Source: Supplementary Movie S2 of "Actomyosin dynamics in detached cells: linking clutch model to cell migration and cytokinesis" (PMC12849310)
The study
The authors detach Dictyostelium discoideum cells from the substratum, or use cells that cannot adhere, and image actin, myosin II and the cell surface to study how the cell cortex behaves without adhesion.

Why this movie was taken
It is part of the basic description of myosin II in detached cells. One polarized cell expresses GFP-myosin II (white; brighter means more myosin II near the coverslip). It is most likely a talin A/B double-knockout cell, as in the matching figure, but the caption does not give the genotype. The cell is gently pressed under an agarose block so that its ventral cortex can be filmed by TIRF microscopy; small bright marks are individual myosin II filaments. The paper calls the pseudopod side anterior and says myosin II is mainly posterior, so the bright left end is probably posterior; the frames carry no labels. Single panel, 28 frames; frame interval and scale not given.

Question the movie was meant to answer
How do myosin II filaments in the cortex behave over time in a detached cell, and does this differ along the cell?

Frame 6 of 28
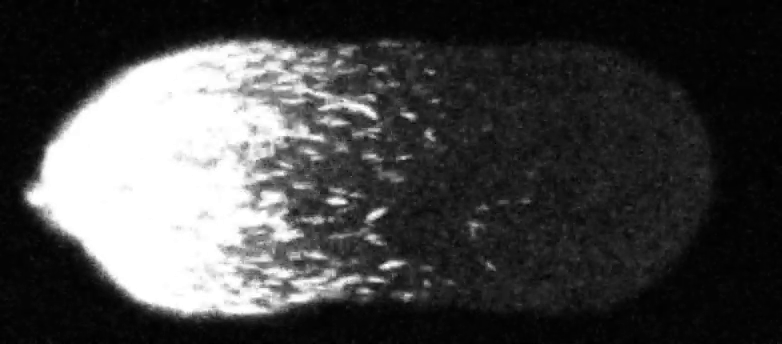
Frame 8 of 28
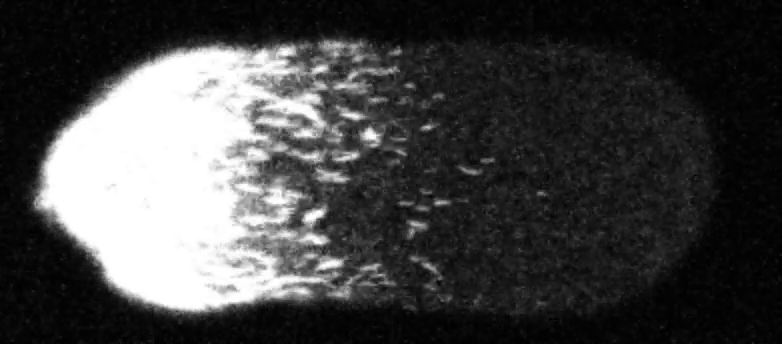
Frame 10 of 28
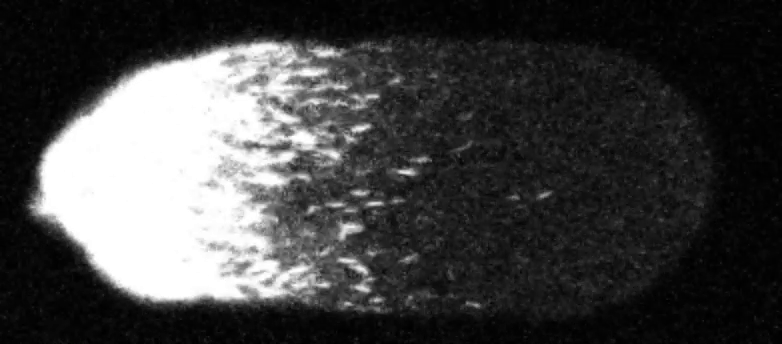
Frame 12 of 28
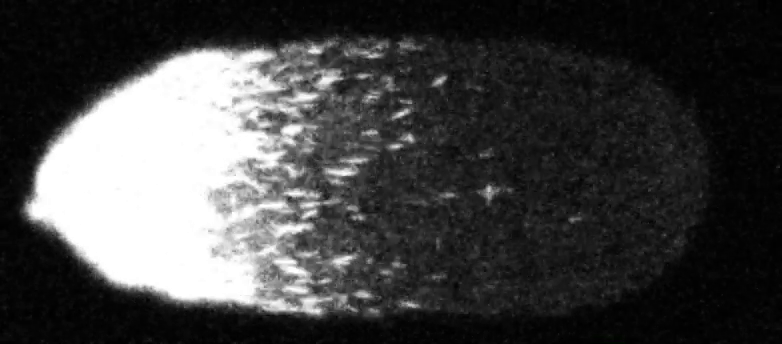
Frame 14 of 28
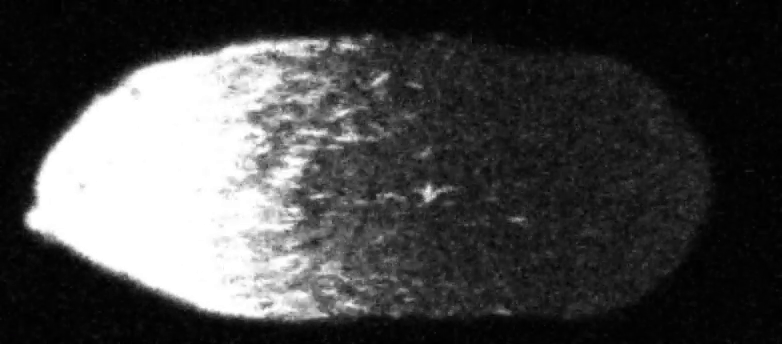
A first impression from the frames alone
A myosin speck stays still against the flow, grows, then is captured and becomes a multi-armed cross, with a train of filaments behind it. Seen: over frames 7-10 one GFP-myosin II speck keeps its position relative to the cell ends and brightens, while filaments behind it move about a twentieth of the cell length per frame. In frame 10 a second filament lies one flow step behind it on the same track. From 10 to 11 the speck moves more slowly than that companion, then reaches full speed and shows several arms by frame 12. Faint filaments lie in line behind the cross in frames 12-14. Inference: a fixed site may start filaments and release them into the flow before the whole assembly engages moving actin. The site could be held by the membrane, by residual contact with the glass, or by a structure outside the cortex. Repeated assembly at one spot would look similar. The background treats filaments as parts of the cortex and does not predict a stationary phase. This is one clear case, so the cause is uncertain.

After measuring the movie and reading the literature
One myosin speck pauses, then joins the flow
In one floating amoeba, 1 of 17 new spots of the motor protein myosin II stayed in place for four frames (probably about 18 seconds) while most others streamed backward, and then it was swept off and became a cross-shaped cluster; why it paused is untested.

In a detached Dictyostelium cell the actin cortex runs from front to rear, and the paper treats myosin II filaments as passengers on it. One speck did not travel with it. In frames 7-10 it stays within about 5 px while the cell ends move 2 px at most and filaments elsewhere about 30 px per frame. It then leaves, with a first step of 22 px and then about 31, and has arms by frame 12.

This is one event. Of 17 new anterior specks in frames 6-27, 14 flow at once, 2 stay and 1 is lost; only this one stays longer than one step. New filaments as a rule do not pause, so the pause needs a special cause or a coincidence.

It is unlikely to be an illusion. Compression copies content between frames 1-5, not in frames 7-10. A moving train would leave a partner one step behind; frames 8 and 9 have none, frame 10 has one. Shuffles give such a chain in 0.07-0.16% of trials, though the event was picked first. Nor is it a slow zone: the paper's mean myosin velocity is nearly flat over the front half.

Two readings remain close. In the first, one assembly was uncoupled from moving actin and later caught. The short first step and the rarity of vanishing specks (3 of 25) favour it. In the second, one area makes specks again and again. A speck is in that area in every frame from 3 to 10, the frame 6 speck is lost, and the frame 10 companion lies where the frame 9 speck would have flowed. About 6 s per frame cannot separate them.

What holds the site is untested. Membrane beads and a receptor do not flow, so the membrane could serve; actin foci flow, so they are poor candidates. Background around the site is at the upper end of controls in frames 8, 10 and 11, so a small ventral bump is not excluded. Bright-field shows no mark there. Release of filaments rests on one companion and is not shown.

The cross is less unusual: Fig. 4H shows multi-armed bodies carried rearward, and a neighbour also grows in transit. Mammalian filaments split and stack.

All five figures and four movies were opened; the paper neither plots nor mentions the pause. Two near papers could not be read, so novelty is provisional. Faster two-colour TIRF of actin and myosin II, over many cells, would decide.

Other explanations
1. Repeated assembly at one favoured area, old specks leaving or vanishing: about 35%. For: specks in the area in frames 3-10 and, in frames 11-28, only one (frame 26); the frame 6 speck lost (frames 3-5 are weakened by compression); the companion one step behind. Against: nothing departed in frames 8 and 9; companion dimmer than its supposed parent, 4494 against 7827; vanishing 3 of 25.
2. A ventral bump or residual contact: about 9%. Background in a ring around the site, 25, 27, 24, 27 in frames 7-10, against control maxima 30, 27, 26, 27: it equals the highest control in frames 8, 10 and 11, so slightly high, not outside the range. No bright-field mark there. Not excluded. The earlier band test included the speck and is void.
3. Fixed body in the cell or on the glass: about 5%. A fixed dark bright-field spot lies near (573,204), about 30 px away; channels agree within about 6 px on average, but the posterior edge differs by 11-21 px, since halo blurs it.
4. Chance meeting of unrelated specks: about 3%.
5. Display, compression, drift or wagon-wheel artefact: about 3%.

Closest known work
Nearest opened: PMC12849310 (source; text and all figures). Same: the cell, the flow, multi-armed myosin bodies carried in Fig. 4H. New: one speck that stood still before it flowed.
PMC7365473 (opened, passages; a model paper): names splitting, concatenation, stacking and templated nucleation of mammalian myosin II filaments. Similar: companion and cluster growth. Differs: mammalian, no still phase against a flow in the passages read.
PMC8156316 (opened, passages): Dictyostelium myosin II filaments, half-life about 7 s, disassembly favoured at the front; no pausing seen in passages read.
PMC4932180 (opened, passages): still myosin clusters in mammalian cytokinetic rings, long-lived and in the ring frame.
PMC8714119 (abstract only): myosin clusters becoming linear arrays.
Not readable: Beach 2017 (PMC5308804) and Yumura 2013, Biol Open, the paper's own source for the flow (not found). Absence in print is therefore provisional.

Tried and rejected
A general pause of new specks: came out against, 14 of 17 flow at once. Train or wagon-wheel reading: no partner one step behind in frames 8 and 9. Compression ghost: rejected for frames 7-10; it weakens frames 1-5, so the specks there are not claimed as one longer pause. First shuffle test (7 pairs against 0.96 expected) included those frames and counted repeats as births; replaced by chain tests, also without frames 1-5. Band test for a bump: void, replaced by rings. Bright-field spot as holder: about 30 px away; first silhouette registration failed, edge profiles used instead. Steady brightening: not found, frames 7 and 8 are equal.

